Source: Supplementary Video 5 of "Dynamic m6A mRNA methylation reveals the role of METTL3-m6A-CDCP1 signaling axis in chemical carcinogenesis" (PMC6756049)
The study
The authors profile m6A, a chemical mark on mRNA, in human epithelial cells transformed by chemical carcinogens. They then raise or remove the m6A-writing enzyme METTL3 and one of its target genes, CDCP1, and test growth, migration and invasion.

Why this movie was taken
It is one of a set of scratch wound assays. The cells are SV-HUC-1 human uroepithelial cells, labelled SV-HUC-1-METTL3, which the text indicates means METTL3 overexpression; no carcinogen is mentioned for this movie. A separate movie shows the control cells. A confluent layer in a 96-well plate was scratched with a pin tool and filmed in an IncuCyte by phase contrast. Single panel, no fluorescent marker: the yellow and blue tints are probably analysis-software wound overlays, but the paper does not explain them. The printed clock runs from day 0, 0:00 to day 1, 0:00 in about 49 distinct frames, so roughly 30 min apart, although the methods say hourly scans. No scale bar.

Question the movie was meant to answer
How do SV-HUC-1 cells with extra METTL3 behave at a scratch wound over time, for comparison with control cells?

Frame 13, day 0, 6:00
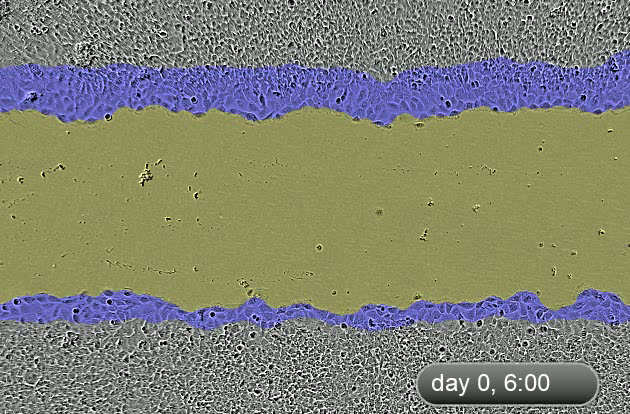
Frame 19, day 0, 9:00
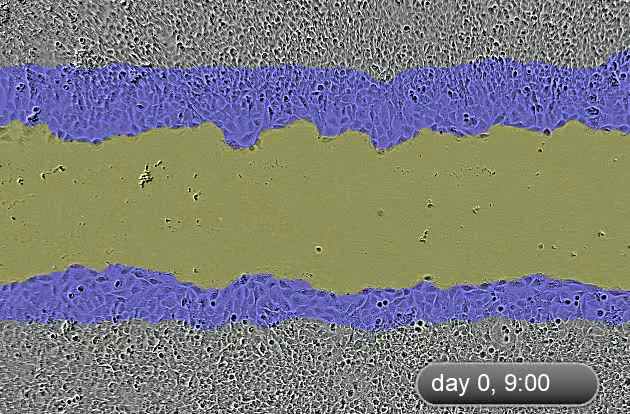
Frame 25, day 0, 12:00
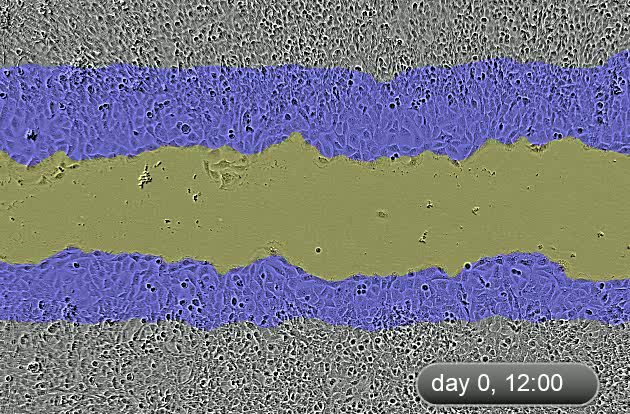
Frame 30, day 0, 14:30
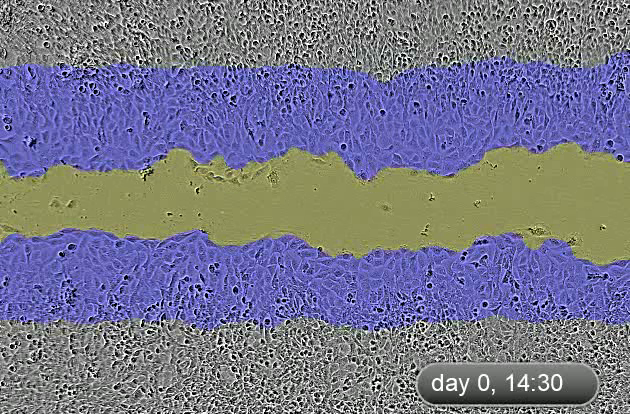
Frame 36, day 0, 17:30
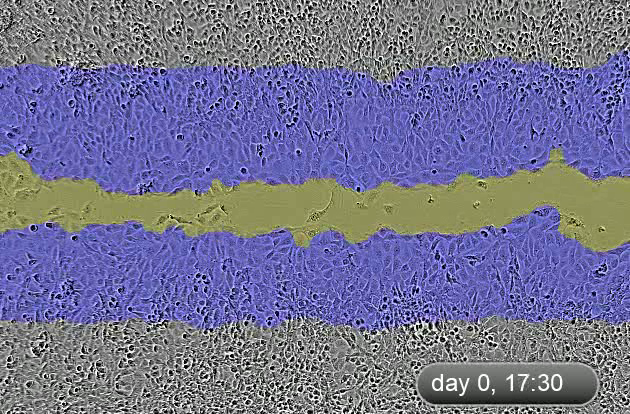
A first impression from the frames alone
Two cells leave the upper front together and cross the gap side by side, about twice as fast as the sheet, at near-constant spacing. Seen in frames: two small compact cells work around the debris line from about 10:30 to 12:00. They are clear of the upper front by 13:00 and near the lower front by 15:30. On the contact sheets their spacing hardly changes, and between 13:00 and 15:30 they travel roughly twice as far as the local upper front, more than the small field shift can explain. Inference: the sheet may hold its edge cells back through junctions, so release raises their speed. The pairing could mean sister cells, a thin unseen tether or matched guidance. Their straight path toward the opposite front, with no visible contact until the end, could be plain persistence or attraction to the other sheet. The notes say the control movie also has lone crawlers, so this need not depend on METTL3. The coordinated pair and the speed difference are the unexplained parts.

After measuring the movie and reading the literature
Two loose cells outrun the healing sheet
In one scratch wound, two loose cells crossed the gap at nearly twice the speed of the sheet behind them; they may be the daughters of one cell that left the edge, but this is not settled, and nothing shows that they were coordinated.

What cannot be tested comes first. At one image per 30 minutes, with no nuclear or junction label, the movie cannot prove a division or show why loose cells are faster. All claims below rest on 2 cells in 1 event in 1 of 5 movies.

Both cells do cross the wound ahead of the sheet. After removing stage jitter of up to 7 pixels, using debris fixed to the plastic, they move toward the lower edge at 13.0 and 13.5 px/h between 12:00 and 15:30. The upper front advances at 6.8 px/h beside them and 8.2 px/h over its whole width. A front drawn from image texture gives 5.3-7.5 px/h. The ratio is therefore 1.6-2.5, and "about twice as fast" is fair for this pair.

The coordinated pair is not supported. At 10:00 and 10:30 one compact cell lies outside the sheet; at 11:00 there are two, 8 pixels apart. From 11:30 spacing swings between 11 and 19 pixels, not significantly steadier than with one cell's steps shuffled. Vertical steps are hardly correlated (0.1, or -0.28 with the first step); sideways steps reach 0.4, but on only 7-8 steps. Two cells crawling independently away from the same sheet would look the same.

The second cell's origin is open. I lean to a division just outside the sheet (about 55%): the early object has the dark area of a mitotic cell beside it, and the later cells total roughly what that cell's daughters do. Against it, the object moved quickly for a dividing cell, only one reference mitosis was measured, and a flat edge cell vanishes from its place just as the second cell appears. Two neighbours leaving in turn is about 40% likely.

Division alone does not release cells: the neighbouring mitosis kept both daughters at the front, as did an edge division judged by eye in the control. Extra METTL3 is not shown to matter. Loose cells occur in 2 of 4 other movies, the control and the CDCP1 knockout. A crossing pair was seen in 0 of 4, two of them viewed only at low magnification.

The paper plots only wound density; the passages and Figs 6 and 7 show no detached cells. Of the papers opened, the nearest reports fast, persistent movement after division in embryonic skin mesenchyme (PMC10553821). What is left as new is one unreplicated instance in a urothelial scratch wound. Deciding test: image edge cells every 3-5 minutes with a nuclear label, and compare newly divided with undivided detached cells.

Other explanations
1. Two neighbouring edge cells left one after the other from the same weak spot (about 40%). For: the edge cell at (54,147) disappears as cell B appears, and a notch in the upper front persists behind the pair. Against: the single object's dark area falls from 33 to 22 px as B appears, as a split would give; B would have jumped about 14 px in one frame, though A had just moved about as far.
2. Matched or tethered pair (about 3%). For: sideways step correlation 0.39-0.40 from frames 24 and 25, on 7-8 steps. Against: vertical correlation about 0.1, or -0.28 including the first step; spacing not significantly tighter than shuffled. A thin tether is not excluded, because compression flattens faint detail between the cells.
3. Attraction to the opposite sheet (about 2%). Straight paths fit it, but persistence away from the parent sheet fits equally; no speeding-up on approach.
4. Stage shift, overlay error or floating debris: rejected. Drift was corrected on stationary debris, the texture front agrees with the mask, and the cells change shape and integrate.
5. METTL3-dependent release: cannot tell. One event in one field; loose cells also occur in the control and KO-CDCP1 movies.

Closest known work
Nearest opened: PMC10553821 (passages). Newly divided mesenchymal cells in mouse skin separate rapidly at mitosis, then migrate fast and persistently for about 180 min. Same: rapid separation followed by hours of quick directed movement, if our cells are daughters. Different: embryonic mesenchyme in tissue, 89 daughters tracked in one explant, no wound edge; chicken cells gained speed without added persistence.
PMC3167843 (passages opened): wounded epithelial sheets are under tension and retract when contacts break; single-cell speed and straightness scored by distance from the edge, also with E-cadherin blocked. Different: no detached pair in the passages read.
Not opened, search results only: PMC2927909 and PMC4509518 (contact inhibition of locomotion); PMC6110746 (leader cells stay attached); PMC13154952 (adhesion turnover in division and migration).
Left as new: only the single instance of a pair crossing a scratch gap ahead of a urothelial sheet. None of the search results described it, but the searches matched titles and abstracts only.

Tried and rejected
Drift as the source of the speed difference: rejected after debris registration. Mask error as the source of slow front speed: rejected, a texture front gives 5.3-7.5 px/h. Pair coordination: step correlations and shuffled-step null, not supported, weak test (7-9 steps). Daughters of the neighbouring mitosis at (68,148) being one of the pair: rejected, both stay at the upper front in frames 24-25; that neighbouring division also did not release its daughters. Area test for division versus two cells: leans to division, does not settle it. Automatic tracking of the control's lone cell: template scores down to 0.47, used only as a rough position range, y 183-202 over 8 h.

